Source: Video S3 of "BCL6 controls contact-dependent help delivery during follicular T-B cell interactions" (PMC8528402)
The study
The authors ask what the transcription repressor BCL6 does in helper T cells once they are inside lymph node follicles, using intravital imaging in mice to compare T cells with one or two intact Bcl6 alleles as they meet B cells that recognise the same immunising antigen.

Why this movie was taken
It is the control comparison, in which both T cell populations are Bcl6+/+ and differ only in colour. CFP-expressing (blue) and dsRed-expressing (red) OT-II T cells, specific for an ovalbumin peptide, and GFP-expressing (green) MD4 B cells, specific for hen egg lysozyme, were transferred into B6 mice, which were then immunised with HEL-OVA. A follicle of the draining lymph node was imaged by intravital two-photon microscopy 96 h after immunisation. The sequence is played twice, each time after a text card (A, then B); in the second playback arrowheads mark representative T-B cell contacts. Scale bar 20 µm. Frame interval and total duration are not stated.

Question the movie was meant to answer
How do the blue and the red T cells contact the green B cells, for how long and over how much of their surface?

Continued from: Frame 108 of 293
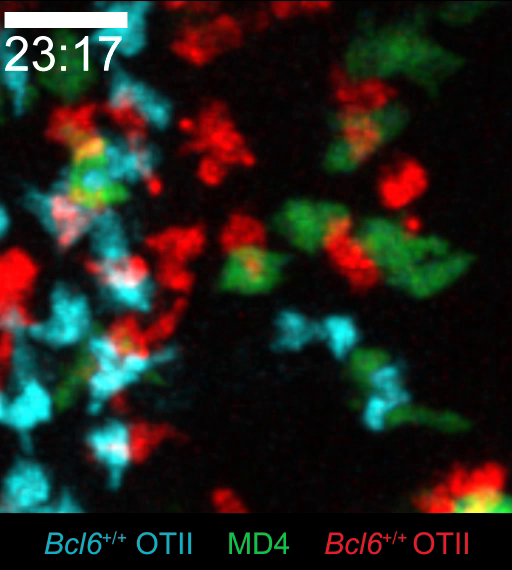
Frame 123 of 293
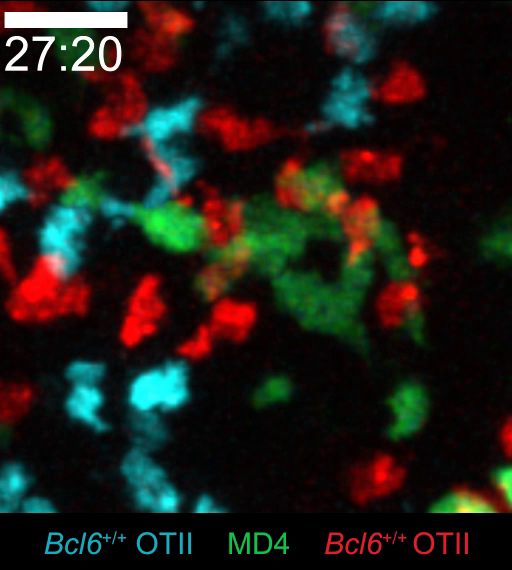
MD4 B cells now gather while helpers keep changing around them. The lower B cell on the right loses its CFP T cell, which pulls down and is clear of it by 25:18, while a dsRed T cell meets its upper side from 24:38. That B cell then moves up about 8 µm and joins the central group, which by 27:20 forms a branched cluster around a dark gap, probably an unlabelled cell. B–B adhesion, a shared attractant or chance crowding could explain this.

dsRed T cells stay around the cluster's margins, repeatedly changing position, whereas CFP T cells touch its upper edge only briefly, around 24:18–24:38 and again around 25:18–25:59. This local imbalance is not general: on the left-hand B cell, dsRed holds the lower flank from 24:38 to 25:59, then CFP spreads across its upper side by 27:00, retreating to a tip 20 s later as dsRed holds the opposite flank.

At the lower corner, dsRed signal has persisted for over six minutes, though successive cells may maintain it.

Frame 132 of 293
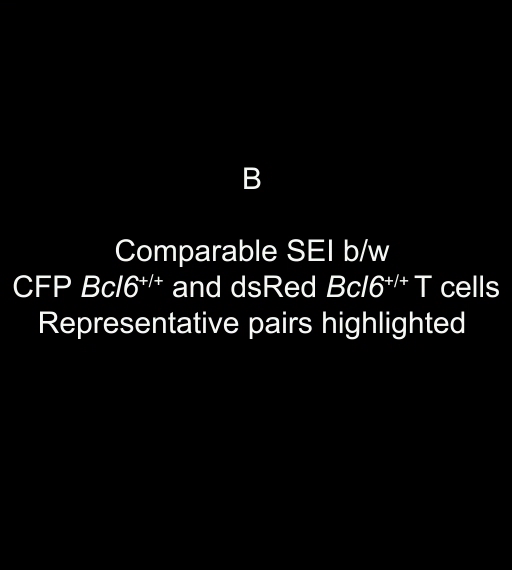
The central MD4 gathering loosens into separate, elongated B cells by 29:42, so the cluster was transient and B cell crawling outweighed whatever drew the cells together. Its dark gap opens as the cells shift. dsRed stays over the upper right B cells for the whole 140 s, while dsRed on the bright left B cell shrinks from a broad patch to small spots by 29:42. That B cell also loses its CFP neighbour at the tip by 28:00. Below, a CFP T cell moves onto a small B cell around 29:01, and CFP still borders it at 29:42.

Away from MD4 cells, a CFP and a dsRed T cell slide along each other around 28:21–28:41, then draw apart until little more than their ends meet from 29:01. Lasting proximity between T cells again shows that closeness alone does not mark cognate contact.

The first playback ends here; the card announces the same events with chosen pairs marked. Across about 30 min, both populations made brief, sustained, narrow and broad contacts, which fits matched BCL6. The marked pairs will illustrate "comparable" engagement, but only counts over many pairs could establish it.

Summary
OT-II helper T cells crawl through the follicle and lie against MD4 B cells, which can present the ovalbumin peptide to them. TCR and adhesion signals probably hold partners together while actin-driven crawling pulls them apart.

Both populations touched B cells from 00:00. CFP cells covered a large B cell for about two minutes or less, then left by 02:22. dsRed cells covered nearly all of another by about 03:20 and released much of it by 04:23. Some attachments lasted longer: one dsRed helper probably about three and a half minutes (to about 08:06), on a B cell that had carried dsRed signal from successive cells since 01:41; CFP about four (to 10:28) and again about three and a half (to 21:16).

Helpers and B cells both changed partners. A mixed lower cluster formed by 11:08 and had dispersed by 12:29. From 14:31 CFP and dsRed cells shared a central B cell. B cells gathered around 27:20 and separated by 29:42. No engagement looked peculiar to one population.

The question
Partly answered. CFP and dsRed T cells both approach B cells by crawling, then spread, slide, hold an edge and release. Both covered most of a B cell's visible surface, usually for a minute or two, and both kept smaller contacts for about three to four minutes; dsRed signal lasted about six minutes or more at two sites, with successive cells. Frames 30–37 show broad cover by each; frames 52–65 and 91–108 show longer contacts; frames 88–99 show shared access.

The replay marks one pair of each kind at 12:49–13:30: a CFP T cell that overlaps an elongated B cell, slides to its flank and leaves after about 13:50, and a dsRed T cell spread over a B cell beside the large right-hand one, its patch shrinking over the same time. dsRed signal had been at that site since about 11:28.

A rough projected count over the first playback gave similar shares of T cell outline bordered by B cell signal, about 6–11% for CFP and 6–9% for dsRed; which was higher depended on the brightness cut-off. This fits comparable engagement with equal BCL6 but does not prove it: cells entered and left in depth, overlap can be stacking, and bright CFP hides B cell signal beneath it.

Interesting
1. Contact breadth can change within 20–40 s while a pair stays attached (CFP at 12:49–13:30; dsRed on the notched B cell, 05:44–07:25), so breadth and duration may be partly separable. Adhesion and help delivery might use different phases. Low to moderate confidence, because projection also changes apparent breadth. Test: three-dimensional contact-area tracking with a T cell calcium reporter, with and without SAP.

2. One B cell often touches two or more helpers (17:33, 18:34–19:55). B cells might add up help, or helpers might compete. Fairly sure that they lie side by side, unsure that both signal. Test: label surface transfer of CD40L, or record B cell calcium, against helper number, including antigen-poor B cells.

3. T cells of both populations curve around dark spaces (dsRed around a gap of about 8 µm at 04:23 and as a closed ring at 07:46–08:26; CFP at 11:08). They may be engaging unlabelled host B cells or macrophages, or squeezing past obstacles. The shape is clear; its meaning is a guess. Test: label host B cells, macrophages and follicular dendritic cells, and compare wrapping in MHC class II-deficient hosts given the same MD4 cells and primed OT-II cells.

